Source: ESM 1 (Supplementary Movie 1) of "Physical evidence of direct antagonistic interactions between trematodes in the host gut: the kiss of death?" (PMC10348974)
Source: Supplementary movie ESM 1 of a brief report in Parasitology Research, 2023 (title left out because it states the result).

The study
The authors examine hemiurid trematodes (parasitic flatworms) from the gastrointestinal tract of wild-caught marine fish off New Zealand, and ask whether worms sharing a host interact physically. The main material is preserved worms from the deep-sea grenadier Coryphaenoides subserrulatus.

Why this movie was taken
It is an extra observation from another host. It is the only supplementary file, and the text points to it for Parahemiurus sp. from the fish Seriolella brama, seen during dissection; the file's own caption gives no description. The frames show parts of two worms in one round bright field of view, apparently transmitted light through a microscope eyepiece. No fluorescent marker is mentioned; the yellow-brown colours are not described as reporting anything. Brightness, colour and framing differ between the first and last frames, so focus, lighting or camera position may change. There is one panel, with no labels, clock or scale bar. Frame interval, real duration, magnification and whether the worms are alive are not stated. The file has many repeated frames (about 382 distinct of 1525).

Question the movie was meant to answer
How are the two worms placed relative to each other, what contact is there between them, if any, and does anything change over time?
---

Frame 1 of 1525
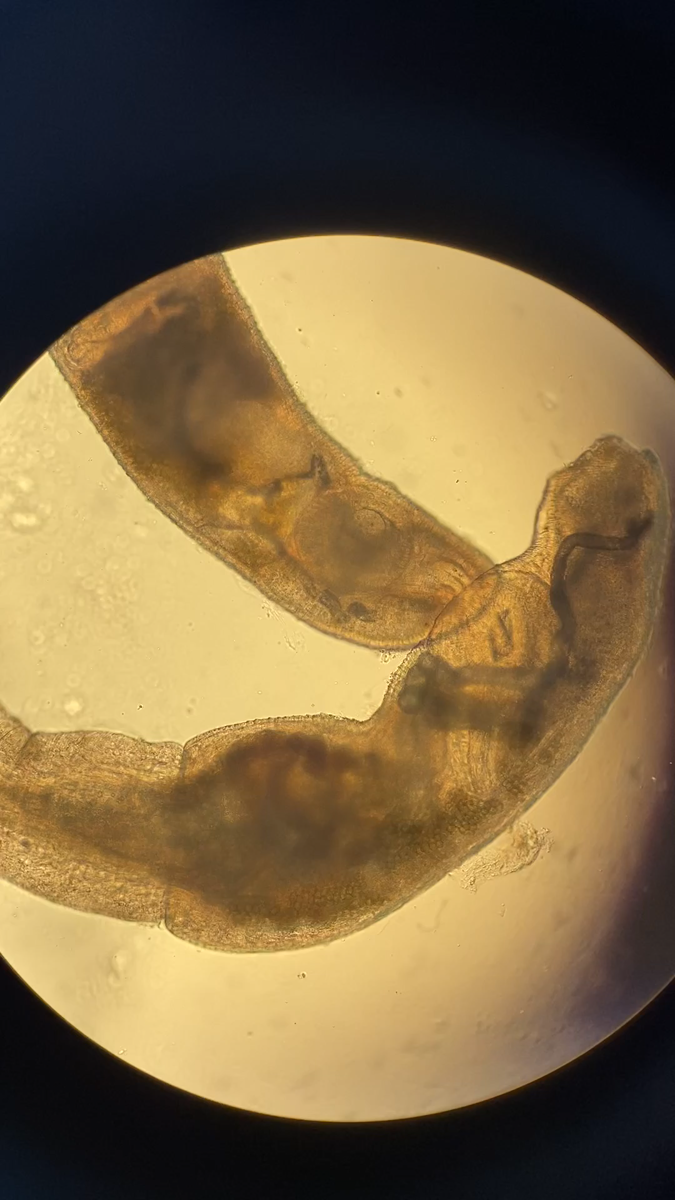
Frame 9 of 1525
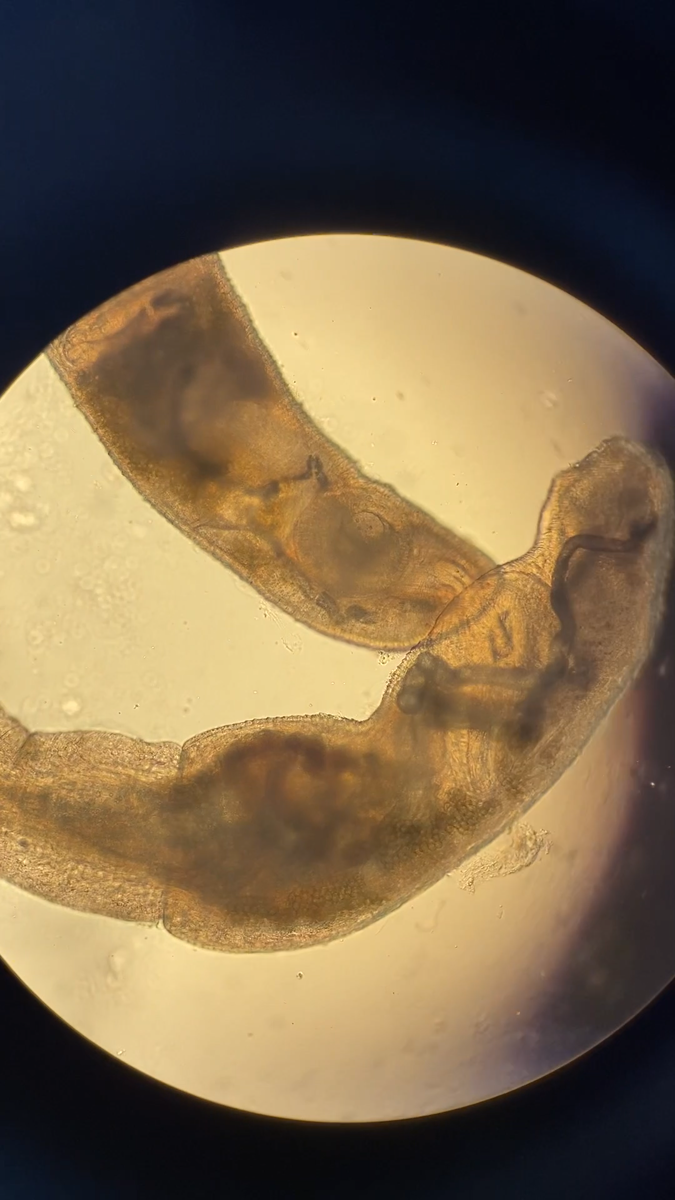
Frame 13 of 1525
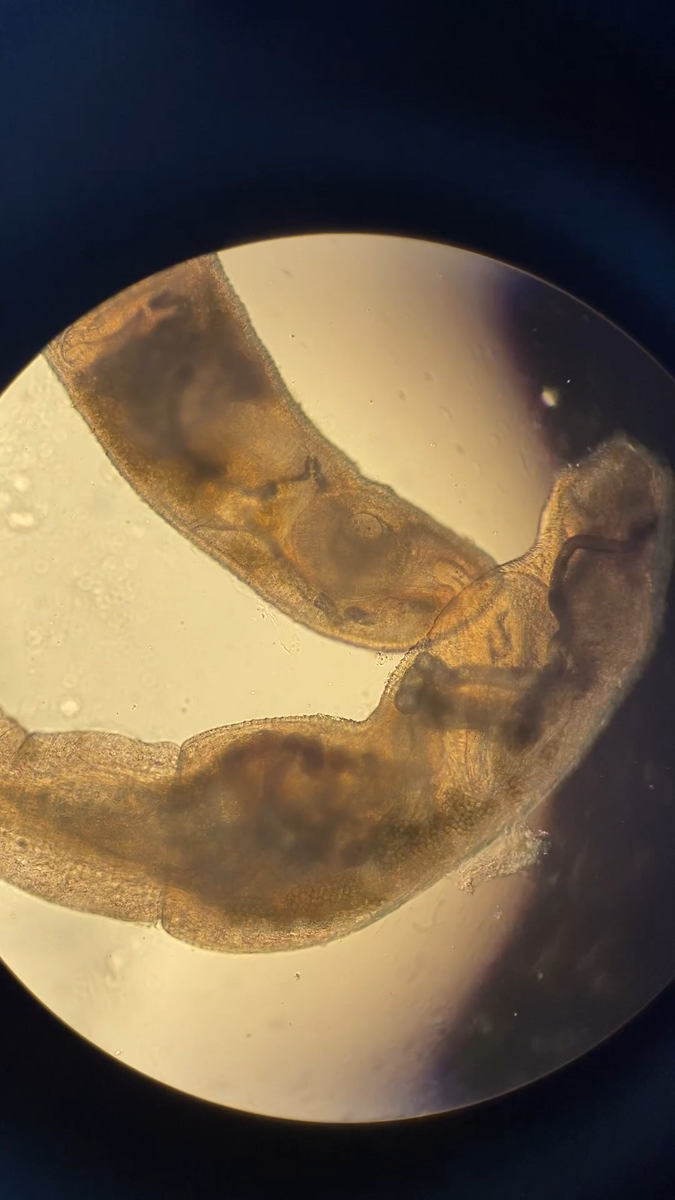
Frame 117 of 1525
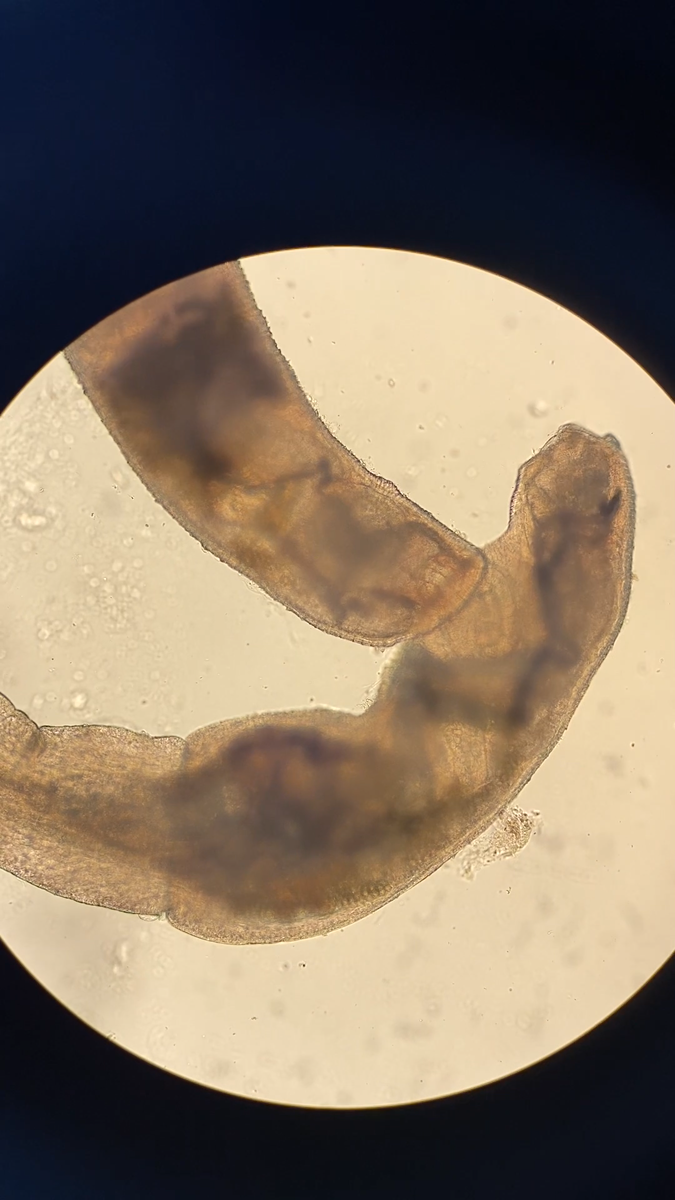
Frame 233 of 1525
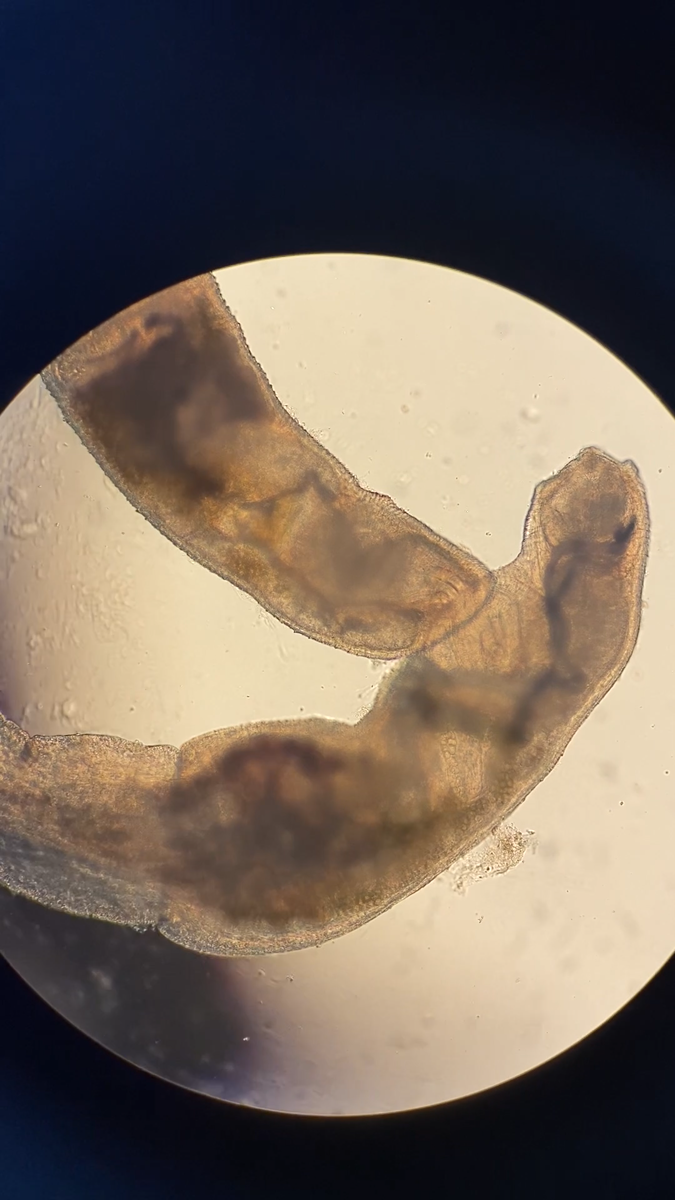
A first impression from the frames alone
One fluke stays mechanically coupled to another through repeated pulls. Seen: the upper tip and lower forebody retreat and return together in about nine strokes, and they stay in contact in every frame shown. The tip keeps roughly the same place beside the lower worm's sinuous cord, while the lower hindbody and probable ecsoma barely move. Known: a hemiurid ventral sucker grips by suction and normally holds host tissue. Inference: a tip that was only pushing should open a gap when it withdraws, so a sucker hold on another worm is the likeliest reading. No sealed rim is resolved.

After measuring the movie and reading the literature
One fluke's sucker probably holds another fluke's end
In this single clip the end of one gut fluke and the belly-sucker region of another move together through nine strokes without visibly parting, which fits the sucker grip that the source paper already reports for this pair, although suction itself is not seen.

Hemiurid flukes hold on to the gut with a muscular ventral sucker. The question was whether one worm in this clip grips the other or only touches it. There is one pair and one movie, and nobody pulled the worms apart, so suction cannot be tested here.

The joint movement is real. After camera drift was removed, marks inside the upper worm's tip and inside the bowl on the lower worm's concave side moved through 50 and 48 px with velocity correlation 0.97 and no lag; time-shifted traces reached at most 0.35. They moved the same way in 9 of 9 retreats and 9 of 9 returns. No decoded frame (0 of 509) showed bright background between them, while the same detector found the real openings beside the contact in at least 492 of 509 frames. The lower hindbody did not take part (correlation 0.00), and the upper worm's movement fell away within 60 px of its tip (0.49).

Some measurements count against a rigid hold. At frame 313 the tip moved 13 px and the sucker 5, and the cord misses that retreat. Marks in the tip shifted by up to 33 px against the sucker centre, which could be slip, rotation or soft tissue. My cord-to-margin distance is not used, because the tracing band limited it.

I read the bowl, with its concentric lines and slit, as the lower worm's ventral sucker. Whether its captive is the head or tail end of the upper worm is not clear, and no narrow neck like that in Fig. 1f is visible.

The first reader argued that a tip that only pushed would leave a gap. That is weak: retreats carry the lower forebody towards the upper worm, and the tip shortens (46 px against 16 px at 60 px behind it, largest stroke). A squeezed tip springing back would also follow. Which worm drives the strokes is unresolved.

The source paper supplies the rest. It describes this movie as 'a large portion of one worm sucked into the ventral sucker of another', seen during dissection, and Fig. 1e,f shows the same arrangement in fixed worms of other species. It cites two 1970s reports of similar behaviour, which I could not open; searches found no further case.

So the grip is the paper's own result. What is left is a description: this pair stayed together through nine strokes. A section of a joined pair, or teasing a live one apart, would test the hold.

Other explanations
1) Pushing plus elastic recoil, no suction: about 0.10. For: in the largest stroke the tip moved 46 px and the upper worm 60 px back 16 px, so the tip is compressed. Against: the tip follows in 9 of 9 returns and the authors' statement; the pixels alone do not exclude it. 2) Overlap at different depths, stuck by mucus or coverslip pressure: about 0.05. For: lens-shaped overlap in frame 1, no depth data. Against: coupling is centred on the contact. 3) Camera or stage motion: excluded by the still hindbody and background. Who drives is unresolved: in the largest stroke displacement grows from step (0) to mid-body (8), sucker (43) and head (65 px), like a swinging lever, but head exceeds sucker in only 7 of 9 strokes, and lag is zero.

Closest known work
PMC10348974 (opened): the same pair and the same conclusion of a ventral-sucker grip. Left as new: only the description and measurement of nine joint strokes. It cites Fried and Lang 1971 and Jacobson et al. 1974 for one trematode attached to another by its ventral sucker; neither was found in the searches or opened. PMC9741374 (not opened, abstract opening only): hemiurid taxonomy, no such attachment in what was shown. Searches in checks found no other paper on adult flukes gripping each other.

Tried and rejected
Raw displacement before drift removal. The corner where outlines cross, as it is not a mark on either worm. Cord-to-margin distance: unconstrained tracing hopped between two lines and banded tracing limits its own range. Lag to find the leader: zero. Slit sharpness against displacement (rho 0.46): focus, light and sucker shape are confounded.

